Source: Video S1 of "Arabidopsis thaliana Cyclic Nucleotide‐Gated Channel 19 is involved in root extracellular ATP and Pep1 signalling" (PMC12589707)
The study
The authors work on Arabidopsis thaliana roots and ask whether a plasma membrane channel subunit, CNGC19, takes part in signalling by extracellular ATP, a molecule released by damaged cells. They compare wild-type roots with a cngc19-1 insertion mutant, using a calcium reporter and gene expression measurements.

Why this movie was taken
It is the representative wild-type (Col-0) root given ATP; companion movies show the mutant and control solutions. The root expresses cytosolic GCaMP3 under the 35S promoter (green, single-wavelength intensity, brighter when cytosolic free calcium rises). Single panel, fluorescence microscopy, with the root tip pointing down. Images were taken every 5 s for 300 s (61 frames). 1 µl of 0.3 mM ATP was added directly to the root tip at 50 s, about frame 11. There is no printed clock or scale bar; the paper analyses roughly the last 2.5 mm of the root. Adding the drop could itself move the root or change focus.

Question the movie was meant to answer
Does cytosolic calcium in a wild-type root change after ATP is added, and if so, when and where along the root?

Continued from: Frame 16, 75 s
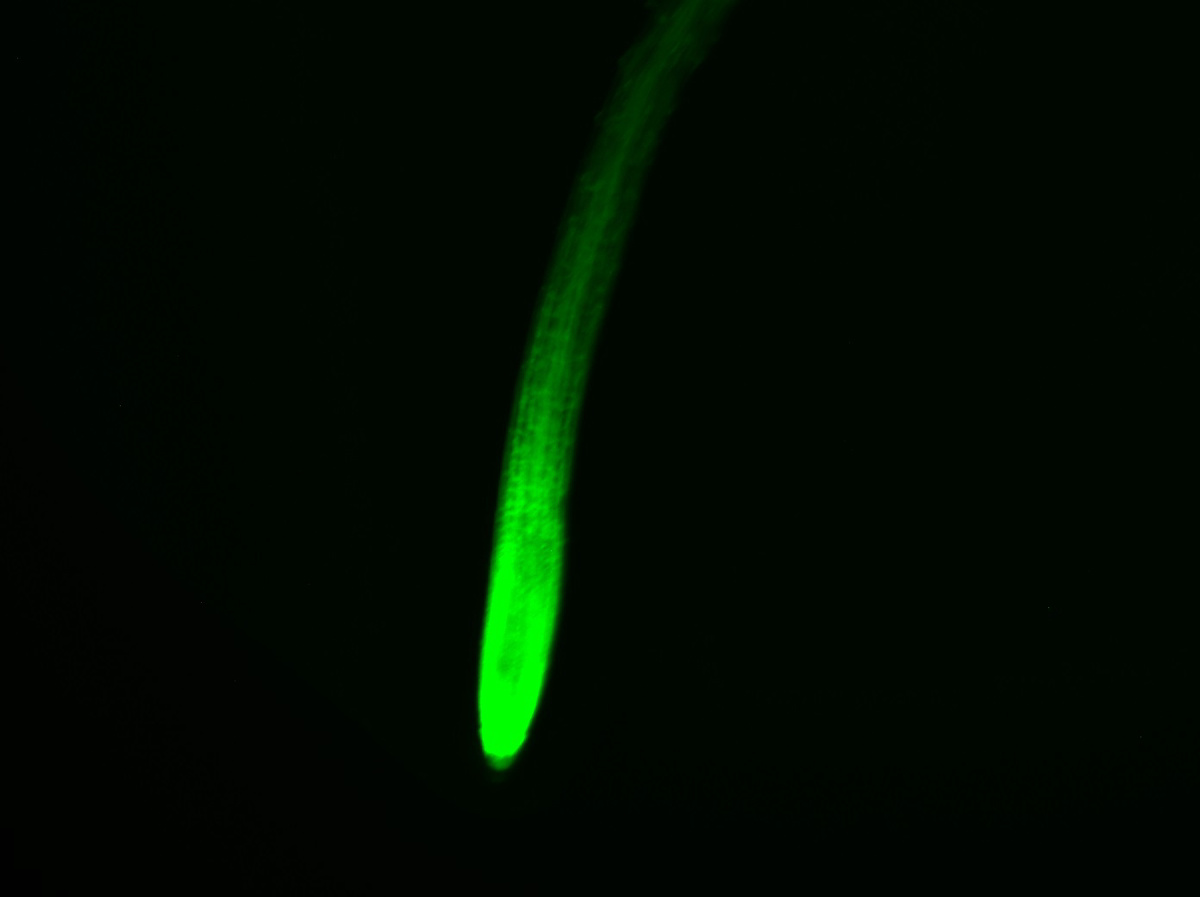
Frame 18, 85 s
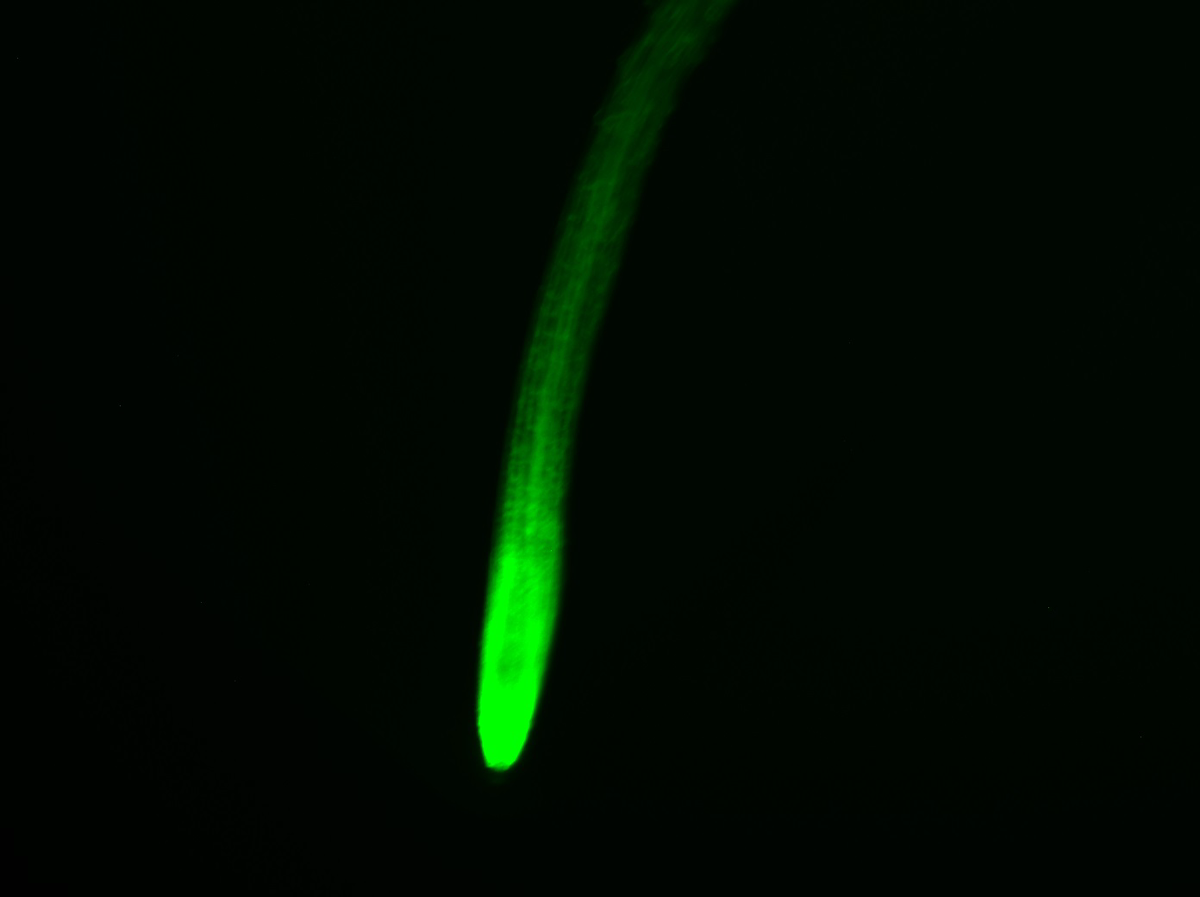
The calcium response is now changing direction in several parts of the root: the upper meristem and early elongation zone have begun to recover, the cap is still being recruited, and older cells may be starting to rise again. GCaMP3 dims progressively through the upper meristem and early elongation zone, and the saturated edge on the leading flank retreats slightly, so the shootward spread seen at 75 s has stalled. Pumps and exchangers there are probably now removing calcium faster than channels admit it. Their outer files lose signal more than the central strand; inner cells may have responded later or be clearing calcium more slowly, though denser cytoplasm could also keep them brighter.

The extreme cap tip, dim at 75 s, brightens stepwise until the strong signal reaches its end; its weak signal was therefore largely a delay. Saturation hides whether the rest of the cap and flanks have peaked, and a dim pocket persists in the meristem core.

Older cells had not returned to rest, and their fading has stopped: GCaMP3 there is about a fifth brighter than at 75 s. The gain runs against the fall in the elongation zone, so it is not a change of illumination, and may open a second, sub-apical calcium rise.

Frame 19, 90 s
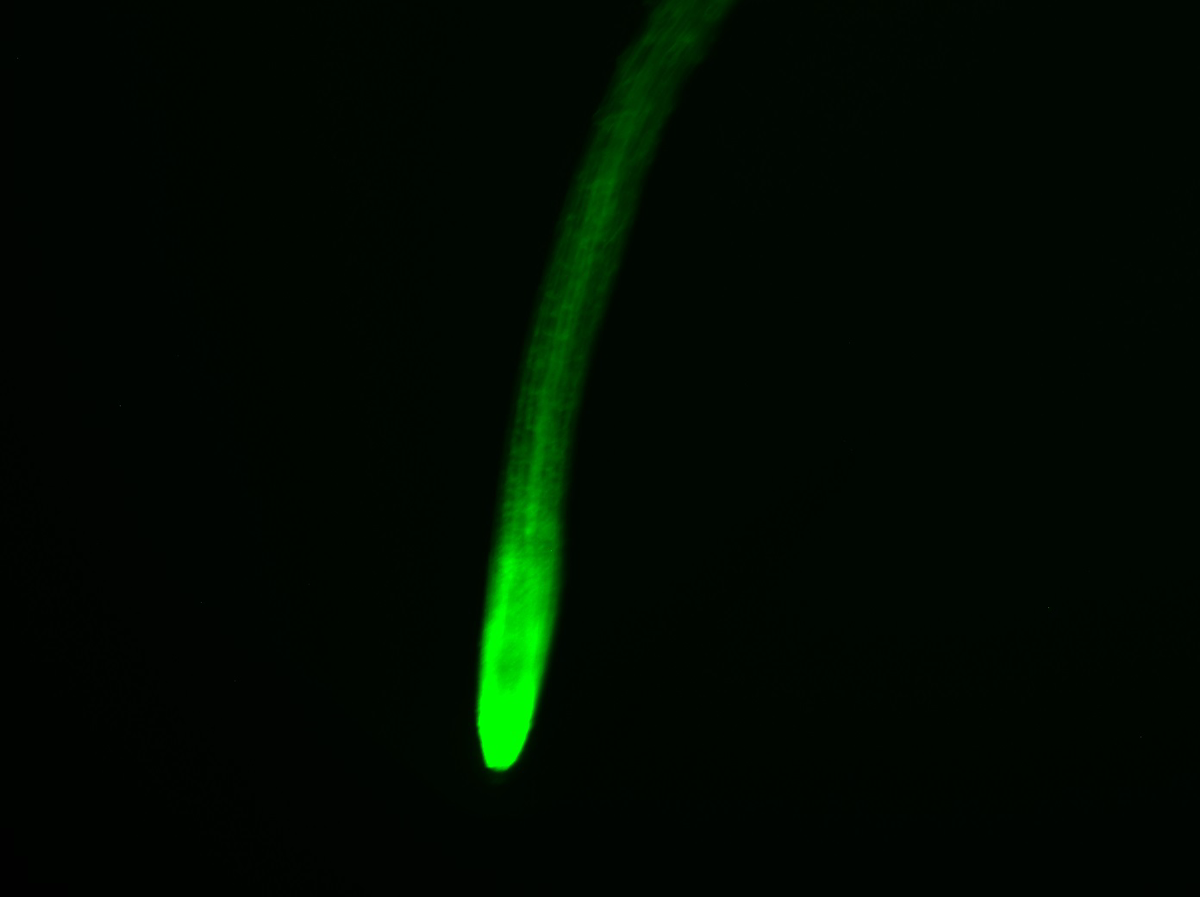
The root is now doing opposite things in neighbouring regions: it clears calcium over a larger part of the tip while its older cells enter a second calcium rise. GCaMP3 falls again in the early elongation zone and upper meristem, and the saturated strip on the leading flank narrows and retreats toward the cap. The opposite flank fades too, so both sides have passed their peak at this level.

The upper meristem and early elongation zone responded after the lower flanks yet recover first, so their response is shorter or weaker. A lower ATP dose farther from the drop could explain this, as could fewer receptors: P2K1 is most abundant in the apical millimetre and declines as cells mature (PMC6943698). Saturation may also hide an earlier decline nearer the tip.

Older cells, about 1.5-2 mm behind the tip if the view spans 2.5 mm, brighten further and are now over a third above their 75 s low, most strongly in the central strand. This is probably calcium entering inner tissue, since focus or bleaching would not raise this region while the next one falls. Other ATP-treated Arabidopsis roots also show a separate, later sub-apical rise (PMC10286661). The cap remains saturated to its end.

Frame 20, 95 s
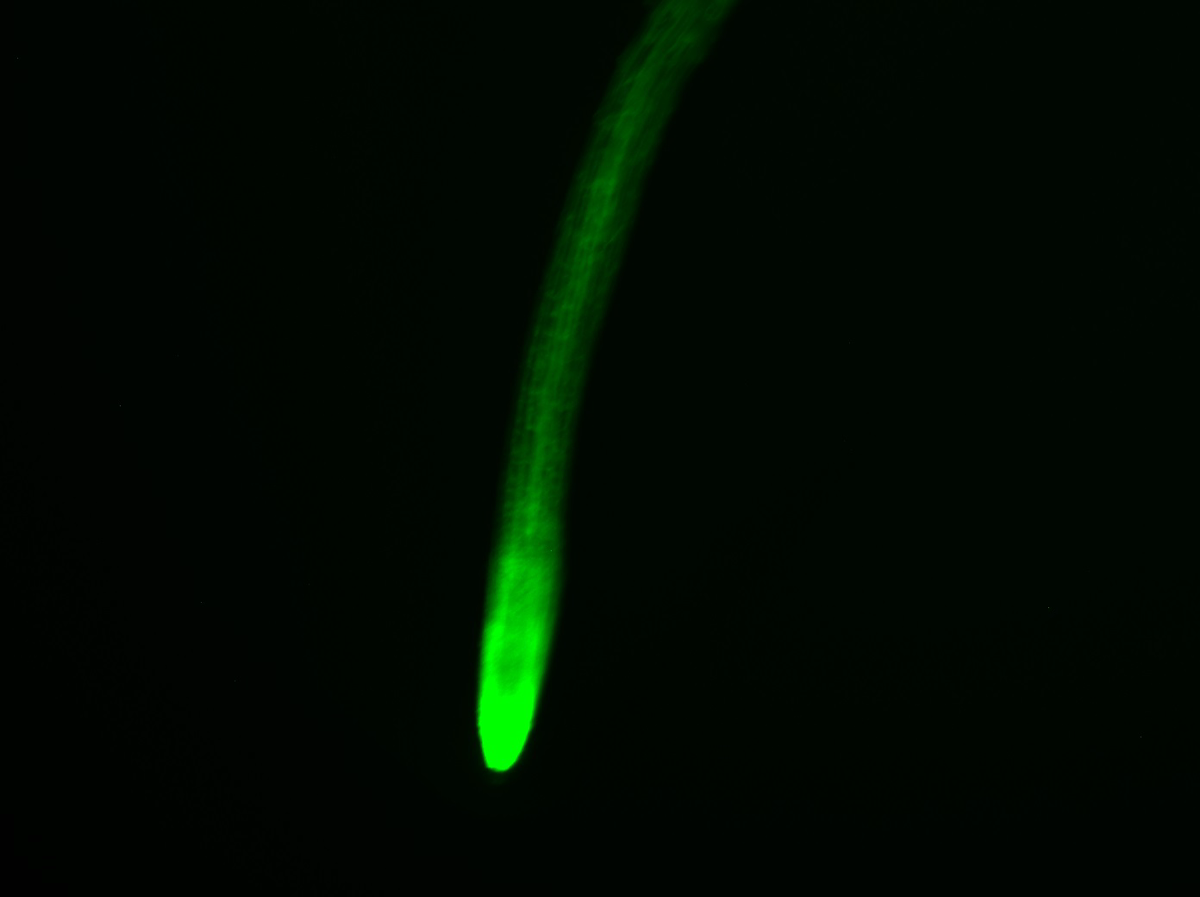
The meristem continues to clear calcium, and recovery reaches farther tipward. GCaMP3 falls on both flanks and across the tissue between them, with the saturated strip on the leading flank retreating again toward the cap. The flanks brightened several-fold within one 5 s step but are fading over several. GCaMP3 releases calcium within about a second, so this slow decay probably reflects the cells themselves: pumps and exchangers working against entry that tapers off rather than stops at once.

As the upper meristem dims, its step down in brightness to the elongation zone stays at the same level along the root. That fixed border looks like a tissue boundary, possibly the upper end of the lateral root cap or the change from dense to vacuolated cells, rather than a travelling front. Cells on both sides are recovering.

Older cells keep gaining: about 1.7-2 mm behind the tip GCaMP3 is now half again as bright as at 75 s, with the central strand standing out. Their second calcium rise may be relayed from the tip through inner tissue, or be a delayed response of their own. The cap remains saturated, so its own decline could be hidden.

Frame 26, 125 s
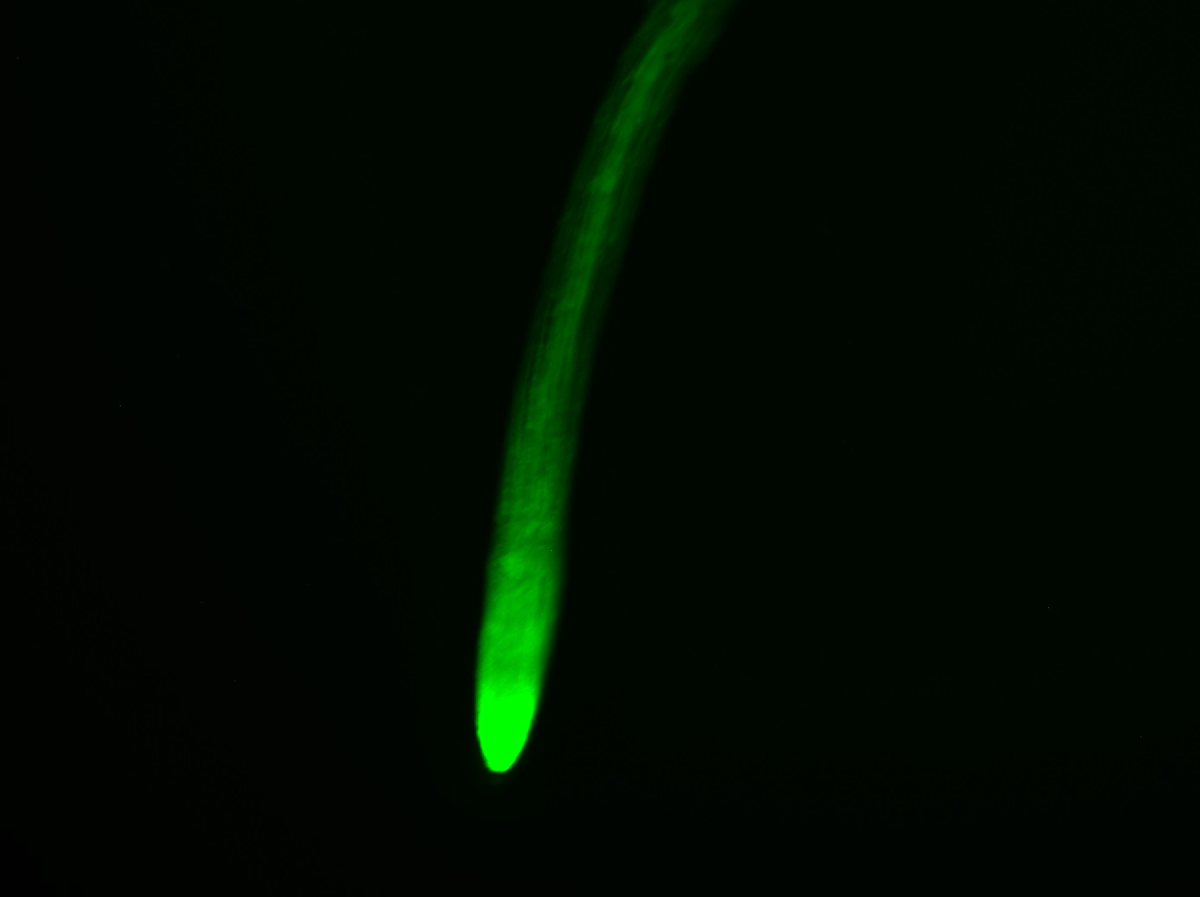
The second calcium rise now crests in the older cells and moves shootward along the central strand. GCaMP3 there peaks at about 100-105 s some 1.5-1.8 mm behind the tip, nearly matching the first rise across the root's whole width, then fades, while the cells farthest from the tip are still brightening. This is the later, more sub-apical phase reported in other ATP-treated Arabidopsis roots (PMC10286661). It may be relayed from cell to cell, or be graded delays in cells that met ATP directly.

The meristem's fast recovery ends at about 105 s. GCaMP3 on its lower flanks drops, then slows, as expected if pumps and exchangers approach a balance with residual entry. The inner files there barely dim, so the dark pocket behind the cap fades mainly because its surroundings fall to its level.

The early elongation zone stops recovering at about 100 s and rebounds by a quarter by 125 s, more on its outer files, with a slight gain in the upper meristem. This softens their border. It is probably a smaller second rise, although slight defocus could contribute. A small cell group at the border shines about 1.4 times as brightly as its neighbours, as it already did at rest, so it probably holds more reporter or cytoplasm. The cap remains saturated.

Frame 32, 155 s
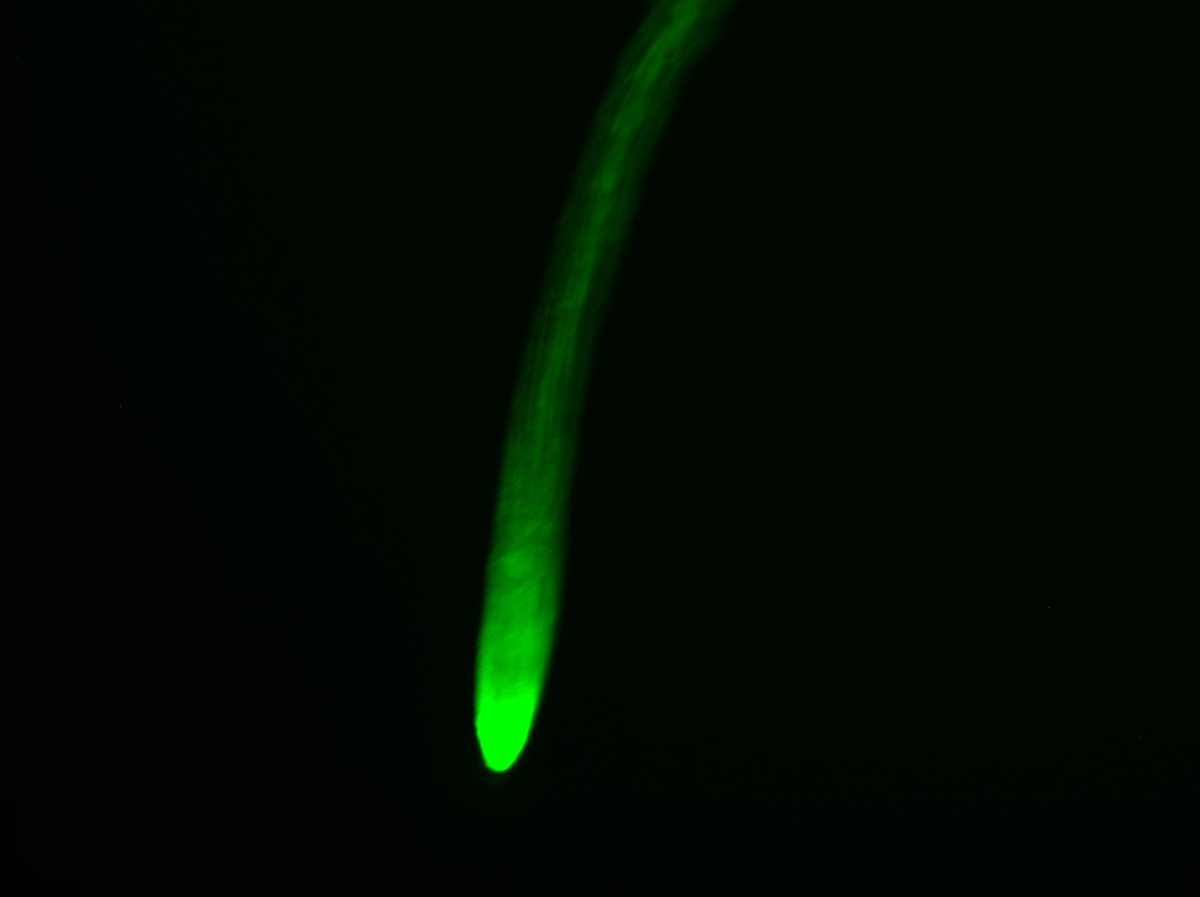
The second calcium rise completes its passage toward the shoot and begins to subside. In the central strand of the older cells GCaMP3 fades where it peaked first, about 1.5 mm behind the tip, but gains another sixth in the cells farthest from it, peaking there at about 150 s. If the view spans 2.5 mm, the crest has moved roughly 0.4 mm in 45 s, near 10 µm/s. That pace fits a relayed signal, but graded delays could look the same.

The early elongation zone passes the crest of its rebound at about 125-130 s and then fades with the upper meristem, mostly after about 135 s. The rebound was therefore a brief event rather than a lasting shift, in keeping with a small calcium transient. The lower meristem hardly changes, so its pumps and exchangers probably outpace residual entry by only a small margin.

The bright cell group at the border fades with its neighbours and shows no separate calcium spike. The cap stays saturated, with its bright upper edge retreating only slightly; whether its calcium remains high is still hidden. The different timing of each region argues against uniform bleaching.

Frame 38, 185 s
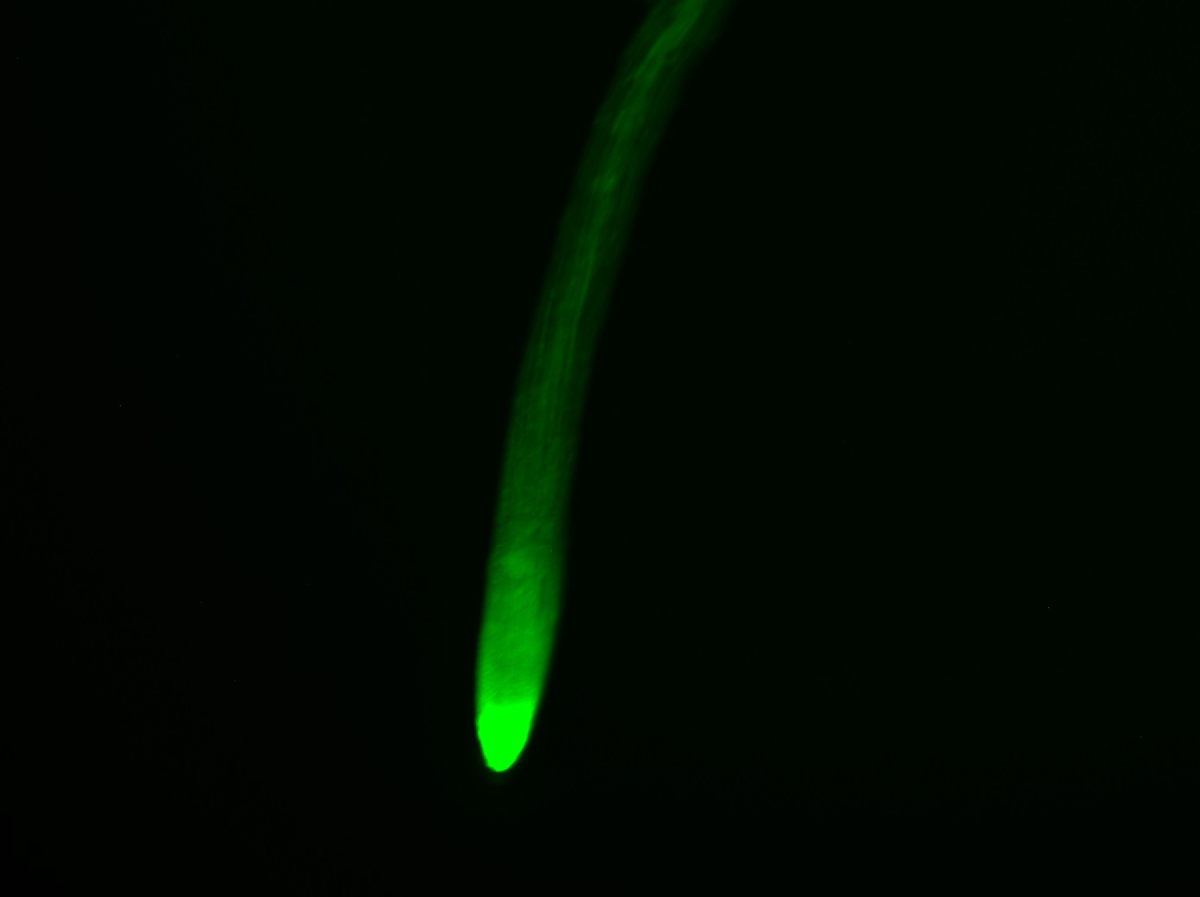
The root eases its cytosolic calcium down almost everywhere, with no new wave. The second rise is now over in the older cells: GCaMP3 fades along their whole visible length, including the cells farthest from the tip that peaked last. Pumps and exchangers there are probably removing the calcium that entered, though the cells are still well above their resting level.

GCaMP3 also fades slowly and smoothly through the meristem and early elongation zone, most visibly in the lower meristem just above the cap. The lower flanks and core fade together and now differ little, so most of the outer layers' extra response is gone.

The strong signal in the cap retreats slightly from its upper margin, leaving a sharper border with the meristem. Cells at that margin are therefore probably recovering too. The rest stays saturated, and since the cap was already bright at rest, that need not mean its calcium remains high. Because all readable regions now dim together, a slow loss of reporter fluorescence or slight focus drift could contribute alongside calcium clearance.

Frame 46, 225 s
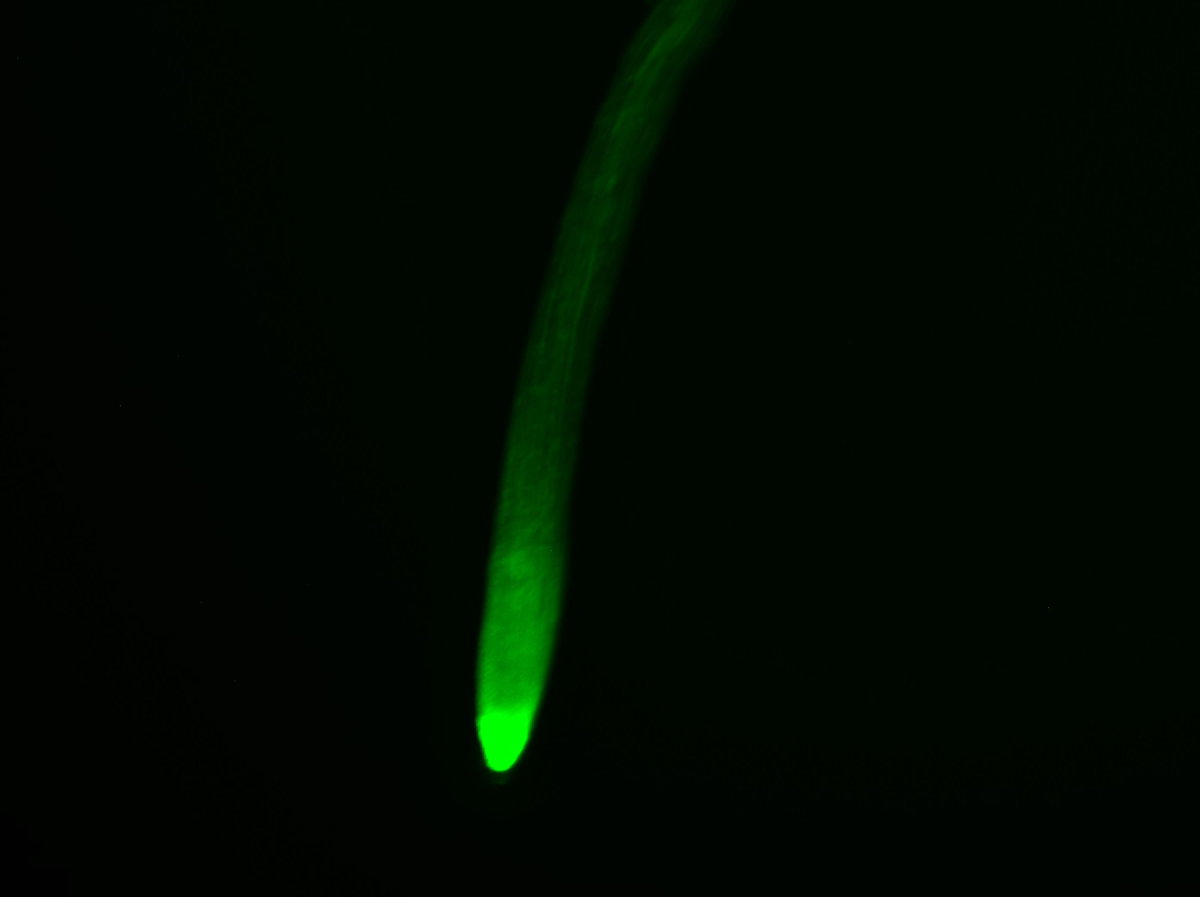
The root is still lowering cytosolic calcium, slowly and without a new wave, 175 s after the addition. GCaMP3 dims in the lower meristem and, gradually, in the elongating and older cells, so the second rise in the older cells is followed by a long decline rather than a third one. The upper meristem has levelled off at more than one and a half times its resting brightness.

Recovery also edges farther into the cap. Its upper margin drops out of saturation, leaving a graded band of cells next to the meristem, so the tipward order of recovery seen since 90 s continues. Those cells may have received more ATP or be clearing calcium more slowly, but they could also contain more reporter and so take longer to drop below the camera's limit. The rest of the cap remains unreadable.

Bleaching, raised at 185 s, now looks less likely as the main cause, because GCaMP3 stayed steady through 40 s of rest, as long as this interval, and the upper meristem holds steady while its neighbours dim. Slight focus drift could still contribute, particularly in the older cells.

